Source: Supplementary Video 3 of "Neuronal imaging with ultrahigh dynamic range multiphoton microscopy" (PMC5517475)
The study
The authors build an electronic add-on for two-photon microscopes, called active illumination (AI), that adjusts laser power pixel by pixel by feedback. They test it on structural and functional imaging of mouse brain.

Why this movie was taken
It is a conventional recording (AI off, fixed laser power) for comparison with recordings at higher power and with AI on. Laser power was set for a low probability of detector saturation. It shows mitral/tufted cells and dendrites in the olfactory bulb of a Thy1-GCaMP3 mouse, imaged in vivo through a craniotomy under isoflurane, during odor stimulation. Mitral cell responses were recorded 300–350 µm below the dorsal surface. The odorants in the study were amyl acetate and 2-methyl butyraldehyde; which was used here, and when it was delivered, are not stated. Single grayscale panel: GCaMP3 fluorescence, brighter when calcium rises. 3.2 frames per second, 3.2 µs pixel time; 50 frames, so about 15 s if no frames were dropped. No clock or scale bar.

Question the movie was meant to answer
With conventional imaging at limited laser power, what changes in fluorescence, if any, can be seen in cells and dendrites around odor stimulation, and where?

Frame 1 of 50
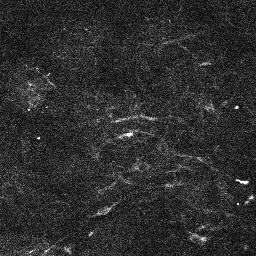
Mitral and tufted cells are the olfactory bulb's output neurons. Each sends an apical dendrite to a glomerulus, where olfactory sensory axons release glutamate, and long lateral dendrites through the external plexiform layer, where reciprocal synapses with granule cells provide inhibition. When odor drives these cells to spike, voltage-gated channels admit calcium. Because spikes can travel back along lateral dendrites, calcium may rise there as well as in the soma. GCaMP3 brightens on binding calcium, so the recording asks which compartments respond strongly enough to be detected at limited laser power.

At this first time point, most of the visible neurons and dendrites are dim, consistent with low resting calcium, though one frame cannot separate activity from differences in expression or focus. A spindle-shaped soma tapers into a process at each end, and its paler interior fits a cytosolic sensor largely excluded from the nucleus. Thin, gently curved segments nearby are probably lateral dendrites crossing the optical plane. A diffuse, mottled patch to one side may be dense neuropil, possibly a glomerular tuft. The few compact, very bright spots could be calcium-loaded or strongly labelled profiles, or autofluorescent material; whether they fluctuate will help distinguish these. No odor response can be identified yet, and photon noise could hide small dendritic signals.

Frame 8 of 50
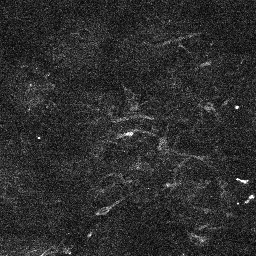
The mitral/tufted cells show no sustained calcium rise over these roughly two seconds, so the population still appears to be near baseline. Somata and dendrites change appearance from one frame to the next without a common build-up. A ring-like soma, its dark centre probably the nucleus, is clear only briefly, then becomes a diffuse blur. A neighbouring flask-shaped soma beside the arched dendrites sharpens, softens and sharpens again, now showing a fine process. The spindle-shaped cell's outline and visible processes also come and go. Because outlines change along with brightness, respiratory or pulsatile tissue movement through the thin optical section probably explains much of this; small calcium transients remain possible but cannot be separated from it.

The compact bright spots persist throughout, favouring stable label or autofluorescence over spiking. The mottled patch looks fainter, but unevenly so. Its tangle of fine strands still fits a glomerular tuft. Glomeruli lie above the mitral cell layer, so in that case this plane would be shallower than the depth stated for mitral cells.

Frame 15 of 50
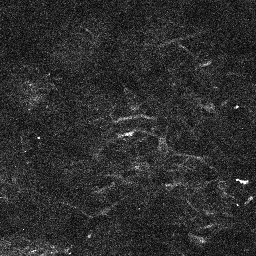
The mitral/tufted cells still show no sustained calcium rise, so any odor response is either absent or too small to detect here. What changes is mostly which part of each cell lies in the optical section. The flask-shaped soma becomes sharpest midway, with a dark, probably nuclear centre and a fine process above it, then fades and partly returns. A ring-like soma below it also appears intermittently. The spindle-shaped cell's body has now nearly vanished, while a thin process, probably one of its dendrites, leads away from its far end.

Similar views recur on a cycle of about 2.3 frames, roughly 0.7 s or 1.4 per second, strengthening the case for rhythmic tissue movement. Breathing is the likely source: mice under isoflurane have been measured at about 75–97 breaths per minute (PMC4858227). Sampling at 3.2 frames per second could still disguise a faster rhythm. Mitral cells can also fire in time with respiration, so small calcium oscillations are not excluded. The mottled patch brightens again, so its earlier fading was not a lasting decline. A dense patch at the field's edge is slightly brighter in the last frame, too little to call a response. The two arched dendrites stay visible throughout, and the bright segment on one varies without a lasting increase.

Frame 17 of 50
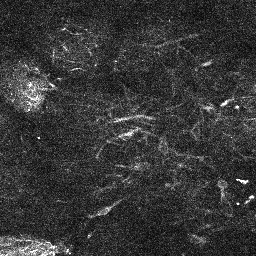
Odor-driven calcium entry into glomerular tufts is probably beginning. Within a single frame, about 0.3 s, the mottled patch becomes a bright, rounded mass of fine intertwined processes, roughly doubling in brightness, and a neighbouring round territory, barely visible before, gains thin bright strands. A third dense patch at the field's edge brightens one frame earlier; if each frame is scanned toward that edge, all three could share one onset, within about 0.1 s, although the round territory rises more slowly. This architecture fits mitral/tufted apical dendrites branching inside glomeruli, where sensory axons release glutamate, so the plane probably includes the glomerular layer.

On the opposite side of the field, another territory fills with haze and fine strands, and the short process leading to it brightens strongly. It is probably a further glomerulus with an apical dendrite entering it.

The unequal brightening suggests different input to each glomerulus, though expression and focus also matter. Both arched dendrites brighten by about a quarter, partly through added haze, while the compact spots stay stable. The spindle-shaped soma sharpens, and another small, ring-shaped soma emerges on the far side. Movement still contributes to such changes; persistence beyond the rhythmic cycle would strengthen the case for an odor response.

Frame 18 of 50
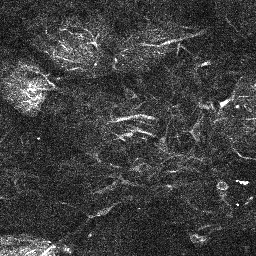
The calcium response is spreading through more glomeruli and probably into the tufted or mitral cells connected to them. Within about 0.3 s, the round territory that was only threaded with thin strands fills with diffuse signal and brighter branches, and a neighbouring territory brightens along with the thick dendrite crossing it. The first glomerulus gains less than it did in the previous frame, so it may be near its peak, and the edge patch has stopped rising. Staggered brightening could reflect differences in sensory input strength or timing, while GCaMP3's slow rise would spread even a common onset over several frames.

On the opposite side, the far glomerulus keeps filling with strands, and the process leading to it becomes thick and bright, tapering toward the tuft as an apical dendrite would. The compact bright spot beside that process stays separate and unchanged, like the other spots, so it is more likely autofluorescent or stably labelled than spiking.

Several somata become clearer as well, consistent with spiking carrying calcium beyond the tufts. One near the far glomerulus shows a dark, probably nuclear centre and an ascending process, and the ring-shaped soma below it gains a bright rim. Movement still contributes: one arched dendrite loses its descending limb.

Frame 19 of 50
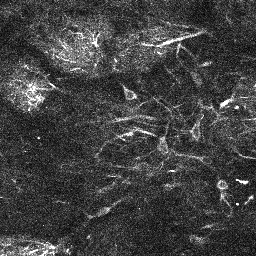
The odor-driven calcium rise probably still grows in the later-responding glomeruli: the round territory and its neighbour gain diffuse signal, and the thick dendrite crossing the neighbour brightens. The first glomerulus keeps its bright branched core but loses some surrounding haze, so it may be past its peak, or the optical section may have shifted.

Several output neurons also become distinct within this one frame. A pear-shaped soma just below the round territory, only a dim outline before, now shows a bright cytoplasmic rim, a dark, probably nuclear centre and a tapering process. Its brightness had stayed level through the pre-response movement, so a calcium rise is likely. The flask-shaped soma beside the arched dendrites shows an ascending process and several long branches, probably its apical and lateral dendrites. Because this branched cell also sharpened before the response, and the upper arched dendrite dims and blurs while the lower one stays bright, movement must explain part of the change. The soma near the far glomerulus and the ring-shaped soma below it brighten further. Lying in the same plane as glomeruli, these are more likely tufted than mitral cells; elsewhere in mice, tufted cells were imaged at about 130 µm and mitral cells at about 270 µm (PMC4219419).

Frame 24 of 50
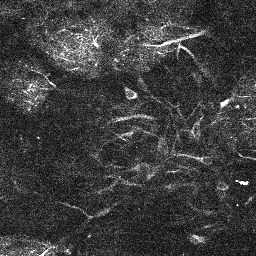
The glomeruli are now following different calcium time courses: over about 1.6 s the two early responders decline while the later ones hold. The first glomerulus loses its bright branched core stepwise, to a little over half its peak rise. The edge patch falls to about half, most steeply in the first frames. The round territory stays filled with diffuse signal, and its neighbour and thick dendrite remain bright, while the far-side glomerulus fades only slightly. Because this outlasts several movement cycles, it strengthens the case for an odor response, and the unequal decay argues against bleaching. The early decline could reflect adapting sensory input, inhibition by periglomerular cells, or calcium clearance after a briefer drive; odor offset is unknown.

Probable tufted cells differ too. The pear-shaped soma stays distinct in every frame, so sustained calcium elevation is plausible. A thin dendrite below the branched cell, ending in a small ring-like soma, now brightens strongly, later than the tufts. Two soma-like bodies emerge at the end of the branch descending from the thick dendrite. The ring-shaped soma on the far side is already fading, and a soma near the edge brightens for about three frames and then starts to fall. A short oblique process beside the descending branch, bright in the previous frames, drops below its resting level, which could be inhibition or a small tissue shift. The branched cell blurs, so movement still obscures responses in single cells.

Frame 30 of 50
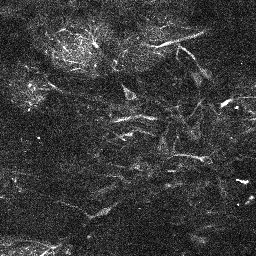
Calcium is now probably starting to fall in the later-responding glomeruli too, but only slightly. Over about 1.9 s, the round territory keeps about nine-tenths of its peak rise, with haze and branches dimming together, and its neighbour and thick dendrite fall to about four-fifths. The first glomerulus fades further, to roughly two-fifths, while the edge patch falls only a little more, so the response is waning at different stages rather than shutting off everywhere at once. Weakening sensory drive, periglomerular inhibition and calcium extrusion could all contribute, with GCaMP3's slow decay stretching the fall.

Some probable tufted cells decline much faster: the ring-shaped soma and the soma near the edge both return to about their resting brightness, so the sensor can follow a fall within two to three seconds. The pear-shaped soma stays distinct but is somewhat dimmer, consistent with falling calcium. The thin dendrite with the ring-like end soma remains bright. The spindle-shaped cell still comes and goes with movement, though on average brighter than before the response. The two soma-like bodies flicker in the same way, but were never distinct before the response, so calcium probably contributes to their visibility. One is apparently joined to the descending branch, which may be a tufted cell's apical dendrite entering that glomerulus.

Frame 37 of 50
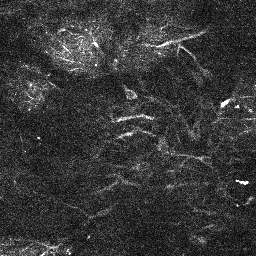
Calcium in the glomeruli is now falling only slowly. Over about 2.2 s, each loses roughly another tenth of its peak rise: the round territory keeps its branches and about three-quarters of its signal, its neighbour stays diffusely bright, and the first glomerulus and edge patch settle near a third. The round territory was barely visible before the response, so it is still well above its starting level about 6 s after onset. GCaMP-type sensors decay at about 1–5 per second (PMC4630588), and the ring-shaped soma here returned to rest within about three seconds of its peak, so the sensor alone should not produce such a long tail. Continuing sensory input, prolonged excitation between tufted and mitral cell dendrites (PMC12044044) or slow calcium clearance are more likely, though the odor's timing is unknown.

The pear-shaped soma dims modestly but keeps its rim and dark centre, consistent with waning activity in a tufted cell. The thin dendrite with the ring-like end soma fades well below its peak, while the upper arched dendrite stays brighter on average than at rest despite blurring at times. The spindle-shaped cell fades, recovers and fades again, which movement explains better. The two bodies near the descending branch also come and go, dimming slightly overall, so a calcium decline there is suggested but not proven.

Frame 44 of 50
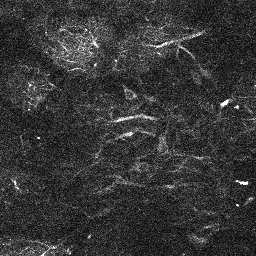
The glomeruli remain in the slow tail of their response, with no sign of a second odor-driven rise. Over about 2.2 s the round territory and its neighbour lose roughly another tenth of their peak rise, the far-side glomerulus falls to about half, and the first glomerulus and edge patch change little. About 8 s after onset the round territory is still far brighter than at the start, at about two-thirds of its peak rise, so sensory input or prolonged dendritic excitation probably continues in its tufts, although slow calcium clearance could contribute.

The pear-shaped tufted cell keeps its bright rim and dark centre, with no decline larger than its frame-to-frame variation. The branched cell beside the arched dendrites shows its soma clearly three times, two to three frames apart, while the spindle-shaped cell sharpens on a similar cycle but mostly at other moments. Such alternation fits breathing-related movement bringing different depths into focus better than fresh spiking. The lower arched dendrite's descending limb also returns, now trailing a long thin process, supporting movement as the reason it vanished earlier. A short process on the first glomerulus's side of the field flickers and ends bright, so a local calcium transient there is unproven.

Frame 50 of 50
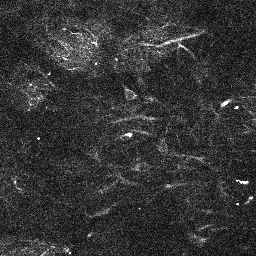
The glomerular calcium response has still not returned to baseline when the recording ends, about 10 s after onset. The round territory and its neighbour keep their haze and branches with no clear further fall, at roughly 60% of their peak rise, and the far-side glomerulus keeps about 40%. The first glomerulus and edge patch remain dimmer, near a fifth. The tissue has hardly moved sideways and the compact spots keep their brightness, so focus drift is an unlikely cause of this plateau, though a small change in depth cannot be excluded. The abrupt onset and unequal decays favour lasting activity or slow calcium clearance in the tufts.

The pear-shaped tufted cell stays recognisable throughout and well above its resting brightness, its rim sharpest early and softer midway, so no further decline is proven. The branched cell's soma and ascending process return for two frames, then fade. The spindle-shaped cell and the bodies near the descending branch also come and go, and the upper arched dendrite's final dimming lasts one frame, all within the range of movement.

Overall, the largest response lies in the glomerular tufts. The pear-shaped soma, the soma near the far glomerulus, the ring-shaped soma and the thin dendrite with its end soma rose clearly with it, and most of them fell sooner than the later glomeruli. Smaller signals in lateral dendrites may be lost in photon noise and motion.

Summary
Olfactory sensory axons excite mitral and tufted cell dendrites inside glomeruli. The resulting calcium entry brightens GCaMP3, and spiking can carry the signal to somata and lateral dendrites. For about 4.7 s the network stayed near baseline; somata came and went on a cycle of about 0.7 s, probably through breathing-related movement. At about 5.0 s the edge patch, the first glomerulus and a glomerulus on the far side rose together, within about 0.1 s once the line-by-line scan is allowed for. The round territory, its neighbour and the neighbour's thick dendrite followed about 0.2–0.3 s later. Several probable tufted somata brightened at about 5.2–5.5 s. From about 5.6 to 9 s the two early glomeruli lost more than half of their rise, while the later pair held until roughly 8 s and then declined slowly. At 15.3 s the later pair kept about 60% of its peak rise, the far-side glomerulus about 40%, and the two early ones under 20%. Continued input, prolonged dendritic excitation or slow calcium clearance could sustain this. Two companion recordings of the same field (Supplementary Videos 4 and 5) show the same glomeruli responding in the same way, so a stimulus-locked odor response is very likely, although odor timing is not given.

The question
Yes: at limited laser power a large fluorescence increase is clear in glomerular tufts, which roughly double in brightness. Compare frame 1 with frames 17 and 19, then the unequal decay in frames 37 and 50. The thick dendrite crossing one glomerulus and the process entering the far-side glomerulus also brighten and stay bright. Somatic responses are detectable too. The pear-shaped soma is flat before the response and about doubles by frames 19–21. The soma near the far glomerulus, the ring-shaped soma, and a thin dendrite with a ring-like end soma brighten as well, and all four also rise in the companion recordings. The branched and spindle-shaped cells are mixed with movement. The arched, probably lateral, dendrites brighten at onset; the lower returns close to rest within about two seconds, while the upper stays somewhat brighter, with haze and movement limiting confidence. Photon noise could hide smaller signals, so absence does not prove silence. Without odor timing, response latency cannot be measured.

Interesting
1. Neighbouring glomeruli differ in both onset and decay. The round territory and its neighbour lag the first glomerulus by about 0.2–0.3 s and outlast it, and both differences repeat in the companion recordings, so I am confident of them. Glutamate input to mitral/tufted tufts also varies in latency and duration between glomeruli (PMC8059884), so receptor affinity or adaptation could be the source, as could periglomerular inhibition. Faster imaging across odor concentrations, alongside a presynaptic calcium or glutamate reporter, would test it.

2. Tuft signal in the later pair outlasts onset by about 10 s, longer than GCaMP3 decay explains, since the ring-shaped soma returned to rest within about three seconds of its peak. The persistence is secure, its cause is not. Tufted cells can give mitral cells long-lasting excitation (PMC12044044), but slices show little recurrent excitation among external tufted cells (PMC8664379). Recording timed brief odor pulses, with glutamate receptors blocked after odor offset, would separate ongoing excitation from slow clearance.

3. Output cells in one field have different time courses: the pear-shaped soma stays raised to the end, the ring-shaped soma and edge soma fall within a few seconds, and a short oblique process brightens briefly and then drops below its resting level, in the companion recordings too. Different parent glomeruli or inhibition after a burst could explain this. A stimulus-locked tissue shift could mimic the drop, so confidence there is low. A calcium-insensitive second label with volumetric imaging would correct for movement, and tracing each apical dendrite would identify its glomerulus.

